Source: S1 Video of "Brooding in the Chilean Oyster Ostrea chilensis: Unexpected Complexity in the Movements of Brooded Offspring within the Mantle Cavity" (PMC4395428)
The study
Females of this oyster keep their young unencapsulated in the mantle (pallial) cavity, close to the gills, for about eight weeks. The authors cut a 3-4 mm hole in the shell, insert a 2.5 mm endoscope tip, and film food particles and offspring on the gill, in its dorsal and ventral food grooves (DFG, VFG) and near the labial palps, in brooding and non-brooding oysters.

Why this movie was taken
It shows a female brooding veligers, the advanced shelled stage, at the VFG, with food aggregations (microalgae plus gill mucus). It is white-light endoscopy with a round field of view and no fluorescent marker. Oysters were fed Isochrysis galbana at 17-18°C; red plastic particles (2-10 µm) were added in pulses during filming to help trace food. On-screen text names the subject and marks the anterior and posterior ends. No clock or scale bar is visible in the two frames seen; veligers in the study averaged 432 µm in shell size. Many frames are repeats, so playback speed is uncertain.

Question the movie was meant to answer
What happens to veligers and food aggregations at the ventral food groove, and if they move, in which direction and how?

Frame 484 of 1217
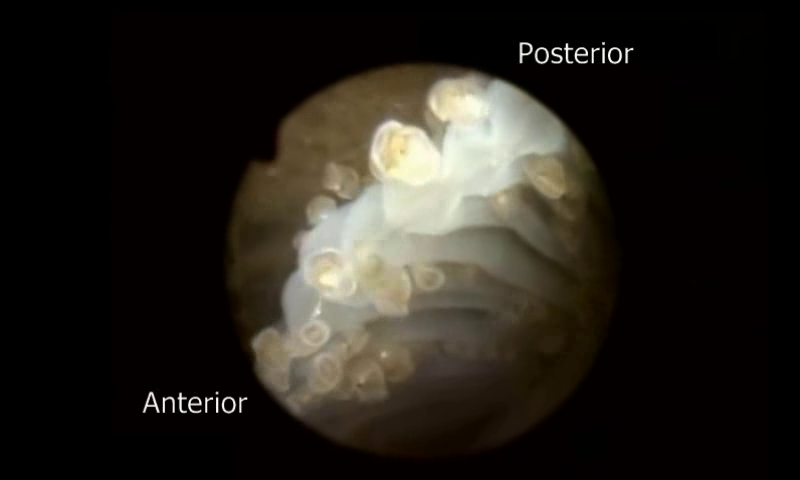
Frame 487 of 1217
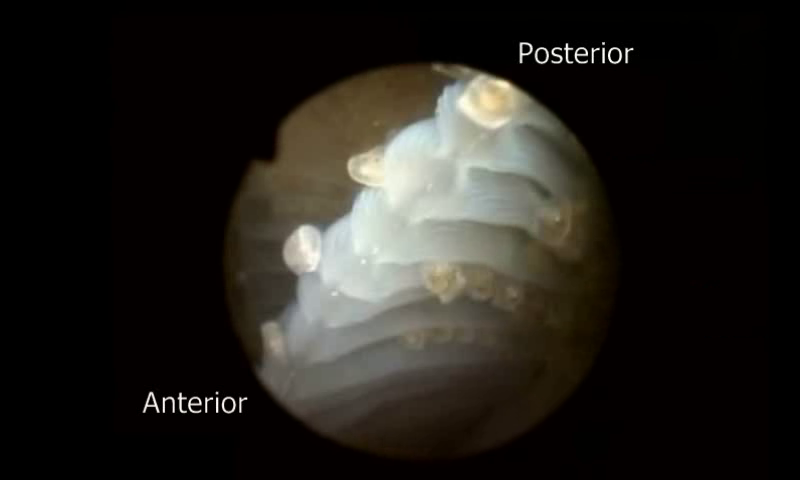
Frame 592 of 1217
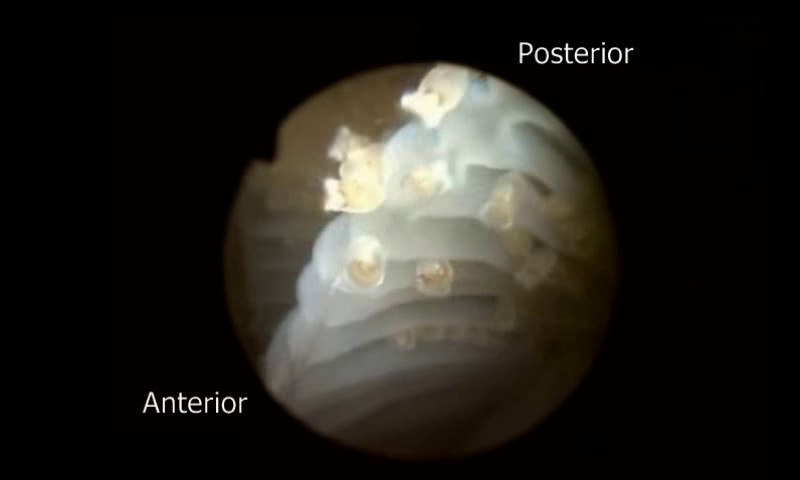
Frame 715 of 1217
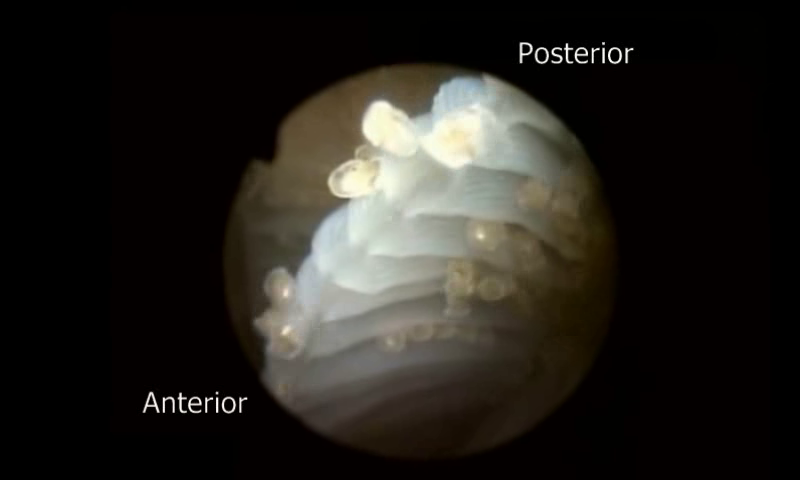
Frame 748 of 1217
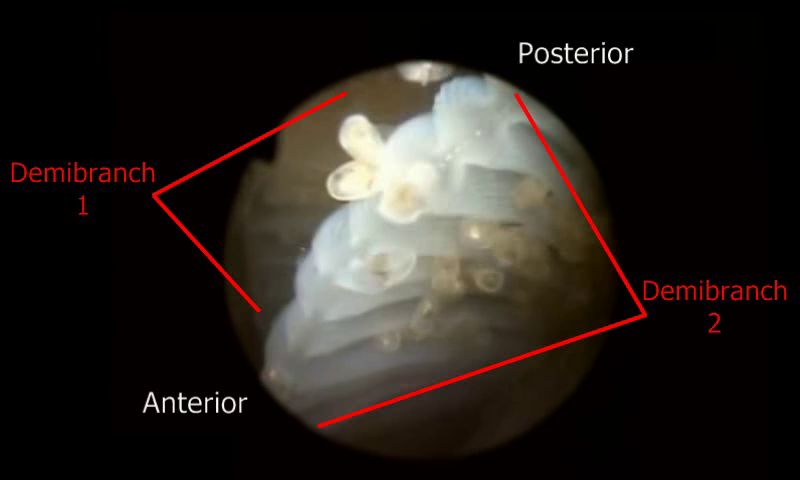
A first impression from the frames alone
Fast posterior counter-stream of veligers beside the anterior conveyor. Seen: several veligers reach the outer side of the margin, turn and run posteriorly out of view, several times faster than the cord moves forward. This recurs before and after the cut. The groove alone does not explain it, and it would let young recirculate instead of ending at the palps. Inference: a maternal water current, swimming, or both. A companion film from the study is titled for a female counter-current, so the current itself may not be new. How veligers switch between the two streams is less explained.

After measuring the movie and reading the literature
Oyster young swept backward beside forward conveyor
In one brooding oyster, some young leave the slow forward conveyor on the gill edge and travel quickly backward in the gap between gill folds, a backward movement the authors already describe, and a few seem to join it part-way along the gill.

What could not be shown comes first: nothing here proves that water carries the young. The one tracer test, tracking small specks, was inconclusive, and most specks it found moved slowly forward.

A brooding Chilean oyster moves its shelled young forward along the ventral edge of each gill fold, with food. The first reader saw some young run fast toward the rear on the outer side of that edge.

The runs are real. Kymographs show steep rearward streaks outside the edge and shallow forward ones on the cord, on both sides of the splice. Nine of 11 chosen streaks could be fitted, with a median of 6.9 px per source frame; five bead tracks went forward at about 1.4 and two cord aggregates at 2.5-2.9. The automatic tracker gives a smaller contrast, 3.7 against 2.2. Gill lobes and parked veligers stay still meanwhile, so drift is excluded.

The outer side is not simply a rearward lane. Of 27 tracks ending there, 16 went rearward and 11 forward; on the margin 4 of 45 and on the gill face 7 of 31 went rearward. Young touching the outer lobes park or creep forward, while apparently suspended ones run. Runs come in bouts, and near the end the outer mass moves forward.

In S6, the one comparable view measured, three streaks ran rearward at 3.0-4.8 against 1.4-2.1 forward, about twofold. It may be the same female. S8, another such view, was seen only as stills.

The paper names a female countercurrent, draws it between the gill folds, plots its speed, and gives 668 um/s for veligers against 226 in the ventral groove. It says suspended young move rearward between demibranchs while others go forward. Its ratio of 3 falls within our 1.7-5. This current is the likeliest cause, but swimming or a local eddy at the margin remains possible. None of the eight figures opened plots rearward movement starting at the ventral groove.

So the counter-stream is already in the source paper. What is left is small: 5 of 16 rearward tracks, perhaps three to five events, began on the inner side, crossed the edge and then ran rearward. The paper describes crossing for embryos and says most veligers stay on the groove. How often veligers cross, why, and where they go are unmeasured, and the earlier study cited as reference 16 was not read.

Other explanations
1) Local return eddy or spill of inhalant flow over the VFG, not the palp-clearing current (0.17). For: 3-5 entries in view; the paper reports embryos crossing the VFG. Against: 9 of 16 outer tracks run >100 px along the margin (range 59-256), rather than simply dropping dorsally; some dim as they go, so some descent is possible.
2) Veligers swimming posteriorly (0.13). For: the paper says veligers swim between the palps; no tracer excludes it. Against: clumps and singles share a direction.
3) Disturbance from shell hole, endoscope or food pulses (0.05). For: runs are intermittent, and pulses are not marked. Against: recurs across the cut and in S6.
4) Camera drift, splice or repeated frames: excluded.

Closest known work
PMC4395428 (source; the only paper opened). Same: fast posterior transport of veligers suspended between demibranchs while others go anteriorly, and recirculation. Left as new: only the 3-5 apparent mid-gill entries of veligers over the VFG, which the paper describes for embryos and calls not massive for veligers. Its reference 16, an earlier endoscopic study of this oyster, is cited there for a cyclical palps-to-inhalant veliger movement; not opened, so it may already hold this. Six searches gave no other paper on the subject by title or opening.

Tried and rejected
Small-speck tracking as passive tracer: inconclusive, mostly slow anterior tracks. Automatic blob linking: usable for direction, poor in crowds, gives lower speeds than the kymograph fits, both reported. S10 kymograph mixed. Two main-movie streaks and one S6 window could not be fitted. Posterior/inward tracks on the plical face near 211, 382 and 385 were noted, not followed up; they would bear on the paper's statement that veligers lack a micro-cycle.

